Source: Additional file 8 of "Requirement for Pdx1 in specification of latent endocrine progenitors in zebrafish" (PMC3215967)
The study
The authors ask how hormone-producing (endocrine) cells of the zebrafish pancreas form at early and late stages, and what the transcription factors Pdx1 and Hb9 do in this. They follow endocrine precursors with a NeuroD:EGFP transgene.

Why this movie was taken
To view the pancreas region live, the large yolk cell was paralysed and removed from an anaesthetised embryo at 3 days post fertilization. The embryo carries TgBAC(NeuroD:EGFP)nl1 and Tg(-8.0cldnb:lynEGFP)zf106; no morpholino treatment is mentioned. Both reporters are green: strong EGFP filling the cytoplasm marks NeuroD-expressing cells, and membrane-linked EGFP outlines the gut epithelium, including the extrapancreatic duct. Single panel, confocal, ventral view, anterior to the left; stills in the paper are projections of z-stacks. One image every 5 min for about 6 h. Arrows in the initial frames mark the NeuroD:EGFP cells to follow. No clock or scale bar is visible in the first and last frames.

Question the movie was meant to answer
What do NeuroD:EGFP cells near the extrapancreatic duct do over time, and do their position, shape or contacts change relative to the duct and the principal islet?

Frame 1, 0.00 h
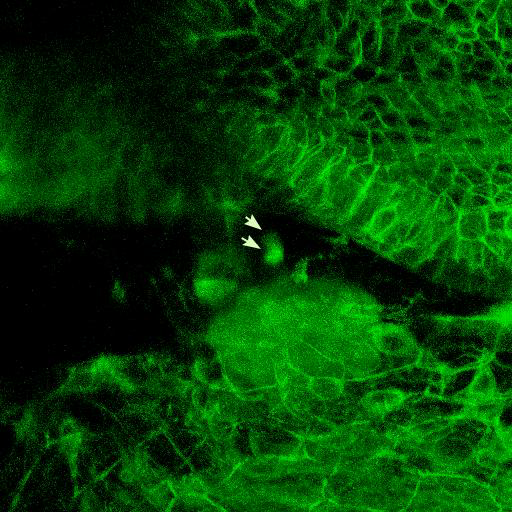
In the zebrafish pancreas, hormone-producing cells form in two waves. The early dorsal bud supplies most of the first principal islet, and later endocrine cells come from ventral-bud-derived progenitors, including cells in or beside the extrapancreatic duct, which links pancreas to gut. In other work, NeuroD switches on in cells already committed to an endocrine fate, and such cells leave the epithelium by loosening junctions and becoming motile. EGFP is long-lived, so it shows that a cell has activated *neurod*, but not which hormone it makes. The movie asks whether precursors near the duct stay, separate or approach the islet.

At 3 days, the principal islet is probably the large, rounded, compact mass with cytoplasmic EGFP. Alongside it, the gut epithelium is already polarised: lynEGFP outlines tall, tightly packed columnar cells. Between the two, the arrows pick out two NeuroD-expressing cells pressed together, the one nearer the islet brighter, both still separated from it by a dark gap. They look compact, without clear protrusions. Another labelled cell or small group sits against the islet's anterior edge, possibly an earlier arrival. The duct wall is not clearly resolved here, so whether the arrowed pair is still embedded in it remains open, as does any movement.

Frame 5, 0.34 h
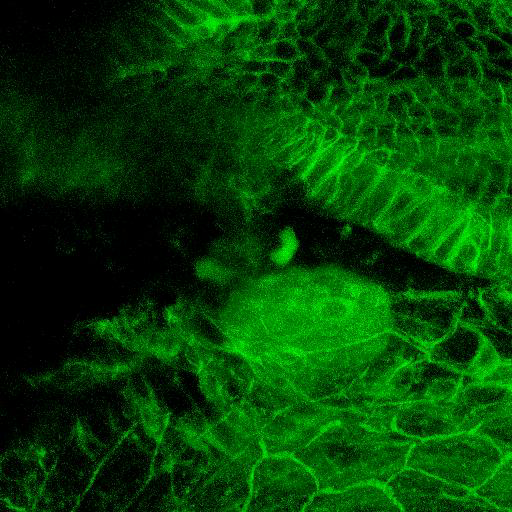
The two NeuroD-expressing cells are changing shape while staying together, which suggests active remodelling rather than commitment to a direction. Their compact oval has become a bean, indented on its anterior side, and the farther cell is now about as bright as its partner. Twenty minutes is short for that much new EGFP to accumulate, so the brightening probably means the pair sits better in the imaged depth, which could also exaggerate the bend. No long protrusion is visible.

The gap to the islet has narrowed, mostly because the islet itself shifted toward the pair. Membrane outlines also slid across the islet and larger polygonal cells appeared beyond it, so whole-tissue settling after yolk removal is more likely than directed migration. A small labelled body beside the islet appears farther posterior along its edge, then is lost against it; whether it is one motile cell is uncertain. The anterior cell has dimmed and pulled slightly away from the islet, weakening my suggestion that it was an earlier arrival.

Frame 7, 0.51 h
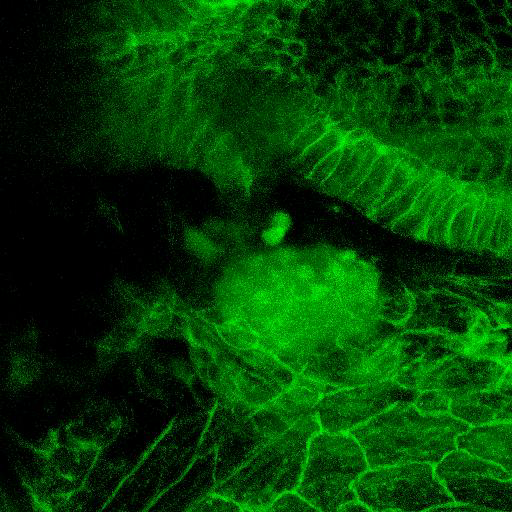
The two NeuroD-expressing cells remain attached to each other, and nothing here shows them advancing on the islet under their own power. The pair, the islet and the gut all shifted in roughly the same direction, mostly in the last five minutes, and the gap between pair and islet stayed narrow. A whole-tissue shift fits this better than migration.

The bean has become two rounded lobes with a notch between them, probably the two cell bodies. The islet simultaneously lost the membrane lines crossing it and revealed brighter individual cells, so the imaged depth changed. My earlier reading of the bend as active remodelling was therefore too strong; tilt or depth could explain much of it.

The vanished membranes probably belong to an epithelium lying over the islet. The anterior NeuroD cell looks more elongated but is too blurred to call motile. A lynEGFP-outlined wedge now tapers from the gut toward the pair, possibly the base of the extrapancreatic duct, though no continuous wall reaches them.

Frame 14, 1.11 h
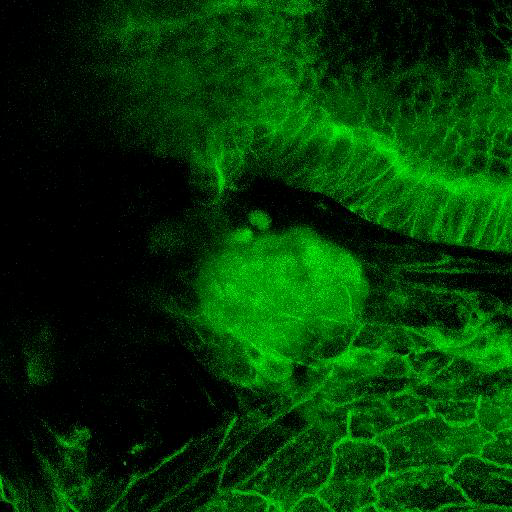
The two NeuroD-expressing cells round up into separate bodies, the first change here that tissue drift alone does not explain. Their centres move apart until about 0.69 h and then stay little more than one cell diameter apart; only afterwards does the shared waist thin, leaving a narrow dark gap by the end. The farther cell shifts anteriorly about as much as the islet, while the nearer one goes farther and now appears to abut the islet's edge. Loosened adhesion, with the nearer cell gripping or sliding along the islet surface, would explain this. The islet bulging toward the pair, or a thin connection outside the imaged depth, could also contribute. The nearer cell's anterior end tapers along the islet surface from about 0.94 h; this could be a short process, but blurred islet signal beside it leaves that uncertain.

My whole-tissue shift was too simple: the large polygonal cells slid posteriorly as the islet moved anteriorly, so layers are shearing, perhaps after yolk removal. The anterior NeuroD cell has faded almost completely, probably leaving the imaged depth. The lynEGFP wedge now ends in a sharp strand with rounded cell outlines on both sides, as expected of cells grouped around a narrow lumen, so it is a good candidate for the extrapancreatic duct.

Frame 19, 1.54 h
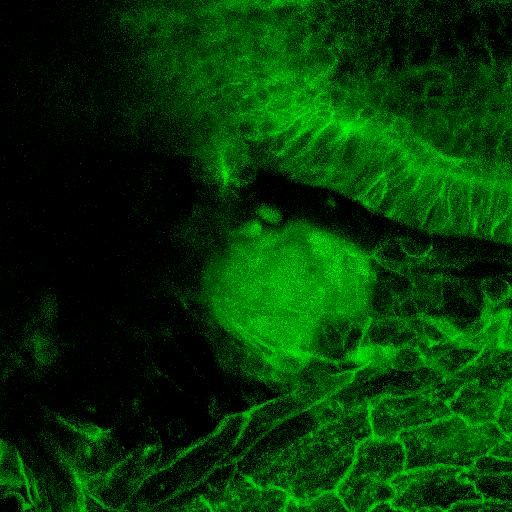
The separation of the two NeuroD-expressing cells has stalled. Their centres stay little more than one cell diameter apart and the narrow dark gap persists, while both move posteriorly and gutward almost in step with the islet, so this displacement is mainly carriage by tissue. The nearer cell stays at the islet's edge, its anterior end still tapering along the surface, perhaps as a short process. The farther one is oval from about 1.29 h, its long axis roughly parallel to the islet surface. That could be early elongation before movement, though a tilt or depth change would look similar.

The lynEGFP strand now looks like closely apposed apical membranes at a narrow lumen: it brightens to about 1.3 h with a rounded lobe of outlined cells on each side. This is how a duct would appear in section, so it is probably the extrapancreatic duct. Its near end lies two to three cell diameters from the nearer NeuroD cell, so the pair sits beside the duct without visible contact in this plane.

Posterior to the islet, flat membrane streaks give way to a ring, then two arcs. Cell rounding and division is possible, but without a chromatin marker a depth shift is equally plausible, especially as the polygonal layer keeps sliding posteriorly faster than the islet.

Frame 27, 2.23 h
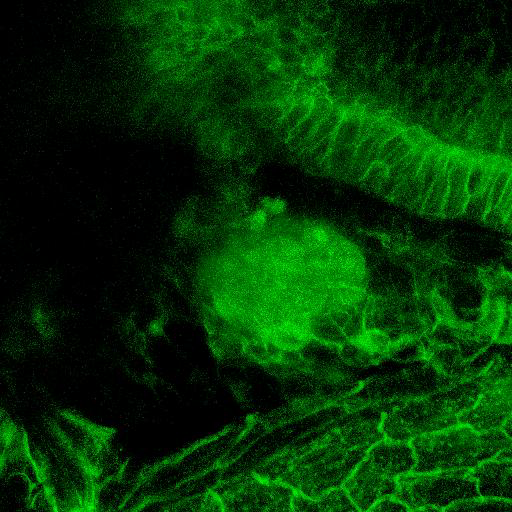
The nearer NeuroD-expressing cell now carries a thin labelled process along the islet surface, the clearest sign so far that one of the pair may be actively exploring. It points anteriorly from about 1.9 h, bears a small bead at 2.06 h, reaches roughly one cell diameter beyond the body at 2.14 h and weakens by 2.23 h. In later zebrafish islets, endocrine cells extend fine dynamic protrusions and contact one another through them before clustering (PMC5818004). A lynEGFP membrane or a thin neighbouring cell in line with the body could look similar.

The two cells do not move closer: their centres stay little more than one cell diameter apart. The dark gap between them partly fills with signal, which could be renewed contact, blur or overlap in depth. Both shift gutward about as much as the islet, so tissue still carries them. The farther cell loses its smooth oval, grows a small point on its anterior side and becomes lobed, which argues against the steady elongation I proposed.

The probable duct's bright strand fades by about 1.8 h, probably through depth change, while faint labelled tissue remains between it and the pancreas. Posterior to the islet, the arcs collapse into a small knot with fine strands and no paired daughters appear, weakening my division idea. In the gut, one cell outline rounds but shows no dividing septum. The polygonal sheet has pulled away from the islet, consistent with continued tissue relaxation.

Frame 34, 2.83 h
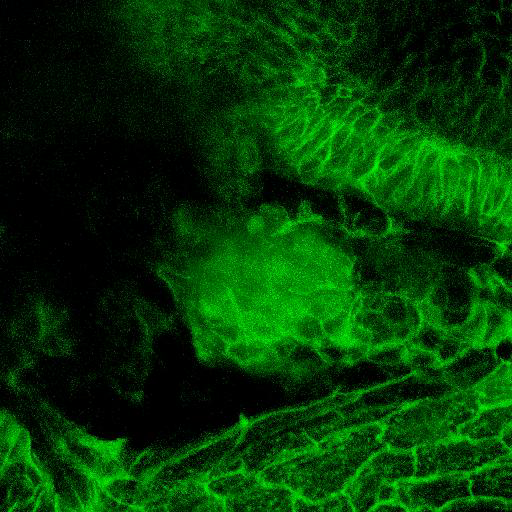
The two NeuroD-expressing cells now lie slightly lower against the islet's gutward edge, but this looks like repositioning together with a depth change rather than entry into the islet. The nearer cell's body stays compact and round, and its thin anterior process reappears between about 2.49 and 2.66 h before going out of view, so it may extend and withdraw or merely cross the imaged depth. The farther cell has dimmed to a faint, rounded profile with a brighter rim, more likely a cell partly out of the plane than one losing its long-lived EGFP. A cell at the anterior NeuroD cell's place is visible again near the islet's anterior edge, consistent with its earlier loss being a change of depth.

Between 2.40 and 2.57 h, lynEGFP membranes appear along the islet's edge beside the pair and bridge part of the gap to the gut. Because gut outlines and islet texture change with them, these are probably existing cells coming into view. The better duct candidate is the rounded, lobed group of cells where the bright strand was, still faintly visible at the gut. Over the same minutes, dim labelled tissue joins it to the pancreas just anterior to the pair, though no lumen can be followed through it. Posterior to the islet, a ring of outlines with a smaller ring inside emerges, possibly a duct or acinus in section. The rounded gut cell gives way to a thick membrane junction, leaving division unsupported.

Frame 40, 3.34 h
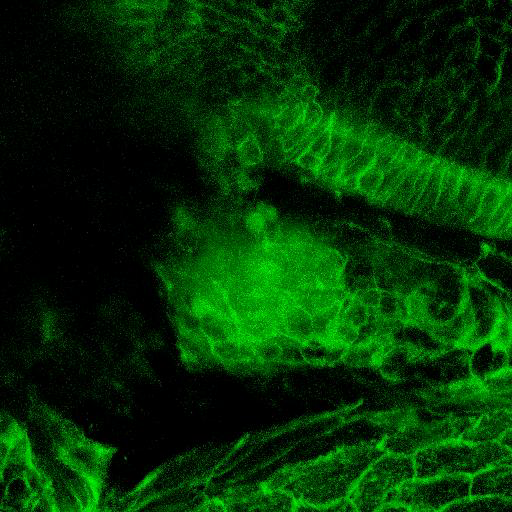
The two NeuroD-expressing cells remain paired at the islet's gutward edge and now overlap as one compact, two-lobed body. The farther cell partly regains brightness by about 3.0 h and more by 3.34 h, which supports my view that it had left the plane rather than lost EGFP. The islet slides anteriorly while the pair hardly moves, so their changed alignment owes more to islet displacement than to cell crawling. At 3.1–3.3 h a dark, rounded, cell-sized space beside the pair is ringed by label, and a faint labelled bridge spans the dim zone between pair and islet; the bridge could be a short process, the edge of an unlabelled cell, or another cell beneath them.

The lynEGFP membranes along the islet edge fade by about 3.1 h, weakening them as duct candidates. Meanwhile, outlined epithelial cells sharpen at the gut's anterior end and extend almost to the pair. They lie where the bright strand was, so strand and cells are probably one structure, the extrapancreatic duct, seen at different depths.

Posteriorly, the ringed structure gives way to smaller cell outlines, and the polygonal sheet draws farther from the pancreas, consistent with continuing tissue relaxation.

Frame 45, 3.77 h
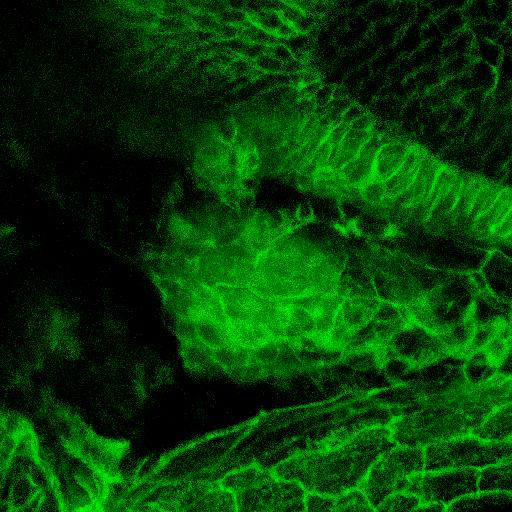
The two NeuroD-expressing cells lose their distinct outline against the islet, but this is better explained by a depth change than by integration. Their bright two-lobed body merges into one blurred lobe by about 3.43 h and ends as a faint, rounded profile at the islet's gutward edge. Over the same period, long thin lynEGFP membranes reappear across the islet and posterior pancreas, probably the flat overlying epithelium seen early on, so the tissue has likely moved relative to the focal plane.

At the gut's anterior end, the probable duct's cells form two rounded lobes on either side of a narrow dark midline, clearest by 3.77 h. Their outlines reach almost to the islet beside the pair. The dark midline lies where the bright strand was seen earlier, so it is probably the same lumen, here with its apical membranes resolved apart or cut at another level. A separate branched strand runs along the islet's edge; its cell of origin is unclear, so I would not call it a NeuroD-cell process.

In the gut, one large rounded outline persists from about 3.43 h among columnar neighbours. Mitotic rounding is possible, but no septum forms.

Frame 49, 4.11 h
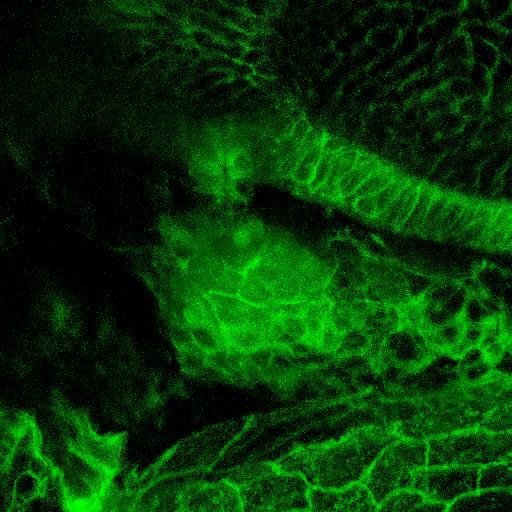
At least one of the followed NeuroD-expressing cells persists as a distinct body at the islet's gutward edge. From about 4.03 h a rounded profile sharpens there, with a brighter core and a fainter lobe, so its blurring was loss of focus, not integration. The lobe may be the partner overlapping it, but the two cannot be separated. The labelled body stays compact, and no protrusion or advance into the islet is visible.

The duct candidate's cells become more clearly radial around a narrow dark slit by 3.94 h, as expected of epithelium polarised around a lumen. A short stalk of the cluster points toward the islet near the labelled body, but a dim gap leaves contact unproven.

The branched strand fades by 4.03 h, while junctions crossing the islet sharpen, consistent with another depth shift. In the gut, the large round outline gives way to narrower columnar outlines between 3.86 and 3.94 h, without a septum or recognisable daughters, so division remains unsupported.

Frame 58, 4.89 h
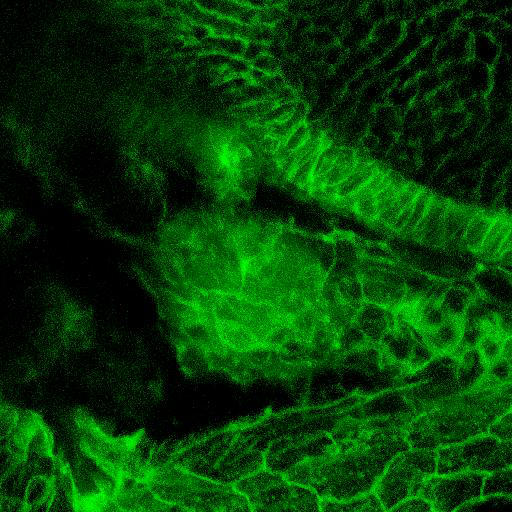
The followed NeuroD-expressing cells fade toward the islet's general brightness without leaving their place at its gutward edge, so the frames show a loss of contrast and not joining. The rounded body is clear at 4.29 h, fades gradually from 4.37 h, is still recognisable as a soft patch at 4.80 h and is weakest at 4.89 h. It keeps its position relative to the islet throughout and does not move deeper into it. Islet cells lose sharpness too, so a focal shift is again the likeliest cause; loss of such long-lived EGFP is unlikely.

The duct candidate's dark slit gives way to a bright core by about 4.46 h. Its apical membranes may have come together, but a different optical level would look the same. Columnar gut cells anterior to it are now better resolved, while the zone between the cluster and islet remains dim, though more labelled than the empty gaps on either side.

In the posterior pancreas, a dark rounded cell appears beside a similar one by 4.63 h, with membrane between them. A neighbour coming into view explains this more simply than division. The polygonal sheet keeps sliding posteriorly past a nearly stationary islet, so shear between layers continues.

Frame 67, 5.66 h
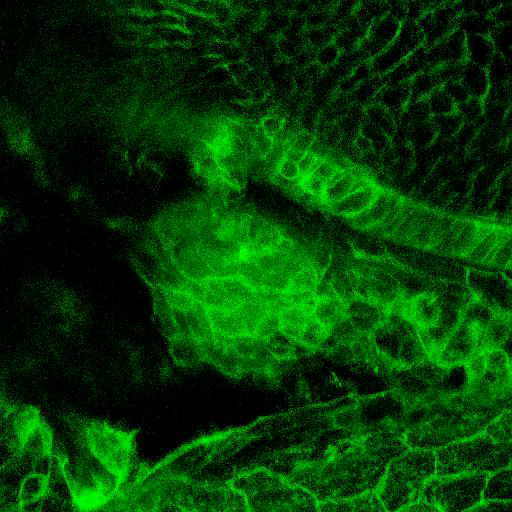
A rounded NeuroD-labelled body becomes distinct again near the islet's gutward border, probably one of the followed cells returning to the plane. Faint at 4.97 h, it is clear from 5.14 h, sharpest near 5.4 h, and softer but present at 5.66 h. It reappears where the followed body had faded, keeps about the same place relative to the islet, and has a fainter lobe on its posterior, gutward side, as the pair had before. A resident islet cell in the same position cannot be excluded. The body is separate from the bright lynEGFP junction just deeper in the islet; both are visible together.

Labelled tissue now extends gutward past the body by about two cell diameters, more than before. Because the body itself has not moved inward, this is more likely surrounding tissue coming into view than a cell crossing the border.

The duct candidate gains clear rounded cell outlines on its islet-facing side by about 5.31 h, around a bright core. From about 5.0 h labelled tissue spans the once dim zone between it and the islet, while the two hardly approach each other. This strengthens the case for a duct–islet connection, though no lumen is traceable.

In the anterior gut, several neighbouring outlines become rounded or broadly oval from about 5.14 h onward. Oblique sectioning of columnar cells is likeliest; epithelial stress after hours of mounting is possible, while simultaneous mitoses seem less likely and no septum appears.

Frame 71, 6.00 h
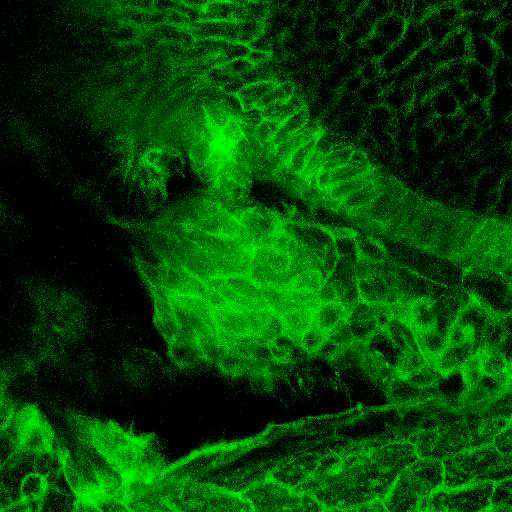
The duct candidate now looks continuous with the islet, the best evidence in this movie for the extrapancreatic duct meeting the pancreas. The neck of labelled tissue already spanning the former gap brightens further from 5.74 h and persists. The cluster's bright core spreads into a star with radiating membranes, as expected where apical surfaces converge on a narrow lumen, though no open channel is traceable through the neck.

The labelled body near the islet's gutward border softens by 5.74 h and is lost by the last frames, as lynEGFP outlines of many islet cells come into view around it. The bright branched junction just deeper in the islet is a different structure, because body and junction are visible together until the body fades. Neither followed NeuroD-expressing cell is identifiable at the end. This again fits a change of depth, and their joining the islet remains unproven.

The anterior gut's rounded outlines give way to narrow columnar cells, supporting oblique sectioning over mitosis or stress. Curved membranes also emerge anterior to the neck, perhaps part of the hepatopancreatic ducts, and along the islet's posterior gutward edge; existing epithelium entering the plane explains this better than rapid growth.

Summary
The zebrafish pancreas adds later endocrine cells from ventral-bud progenitors; those arising from the extrapancreatic duct enlarge the principal islet (PMC4556004). Here, two NeuroD-expressing cells began pressed together between gut and principal islet, separated from the islet by a dark gap (0.00 h). By 1.11 h they had become two rounded bodies with a narrow gap between them, the nearer one abutting the islet. They then stayed little more than one cell diameter apart while the gap partly filled. The nearer cell bore a thin anterior process along the islet surface at about 1.9–2.2 h and again at 2.5–2.7 h. The pair stayed at the islet's gutward edge and overlapped by 3.34 h. At least one was still visible at 4.80 h, and probably again at 5.14–5.66 h; neither was identifiable at 6.00 h. Meanwhile the islet shifted, the polygonal sheet drew away, and the imaged depth changed, so tissue motion accounts for much of the displacement. The probable duct appeared as cells around a bright strand by about 1.2 h, around a dark slit by 3.77 h, and continuous with the islet from about 5.0 h.

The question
The movie answers this partly. The two NeuroD-expressing cells change position and contacts relative to the islet: they are separate from it at 0.00 h, the nearer abuts it at 1.11 h, and both lie at its edge afterwards. That early approach covers about one cell diameter relative to the islet; the later change is mostly the islet sliding past a pair that hardly moves. Their shared waist thins and later partly fills, but the cells stay paired. The nearer cell's transient process is the best sign of active behaviour, though a membrane or neighbour in line with it could look similar. Relative to the duct, the pair lies to one side, two to three cell diameters from the strand's end at about 1.3–1.5 h, without visible contact in this plane; starting contact is unresolved. The approach fits association with the islet, but depth change prevents attributing it to active migration. Entry into the islet is not shown: late on, labelled tissue extends past the probable cell, but no cell crosses the border.

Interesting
First, the nearer NeuroD-expressing cell appears to extend and lose a thin process about one cell diameter long (1.9–2.7 h). In later zebrafish islets, fine dynamic protrusions link endocrine cells before clustering (PMC5818004), so the process might contact other endocrine cells. Confidence is moderate that the structure is real and low that it belongs to this cell. Mosaic membrane labelling in NeuroD cells with full z-stacks, and PI3K inhibition, would test it.

Second, the probable duct shows a bright strand (about 1.2–1.5 h), a dark slit (3.4–4.1 h), then a bright core and star-like membranes (6.00 h). Apical surfaces may be opening or closing a lumen. I am fairly confident of the radial organisation, but not of remodelling, since different optical levels could look alike. Apical markers such as ZO-1 or aPKC, with a lumen dye, would distinguish these.

Third, the polygonal sheet separates from the islet, opening a dark gap by 2.83 h. Confidence in relative movement is high; its cause is uncertain. Tension released by yolk removal is likely, and the shear may carry precursors passively. Comparing yolk-intact embryos, laser cuts in the sheet and fixed tissue landmarks would test this.

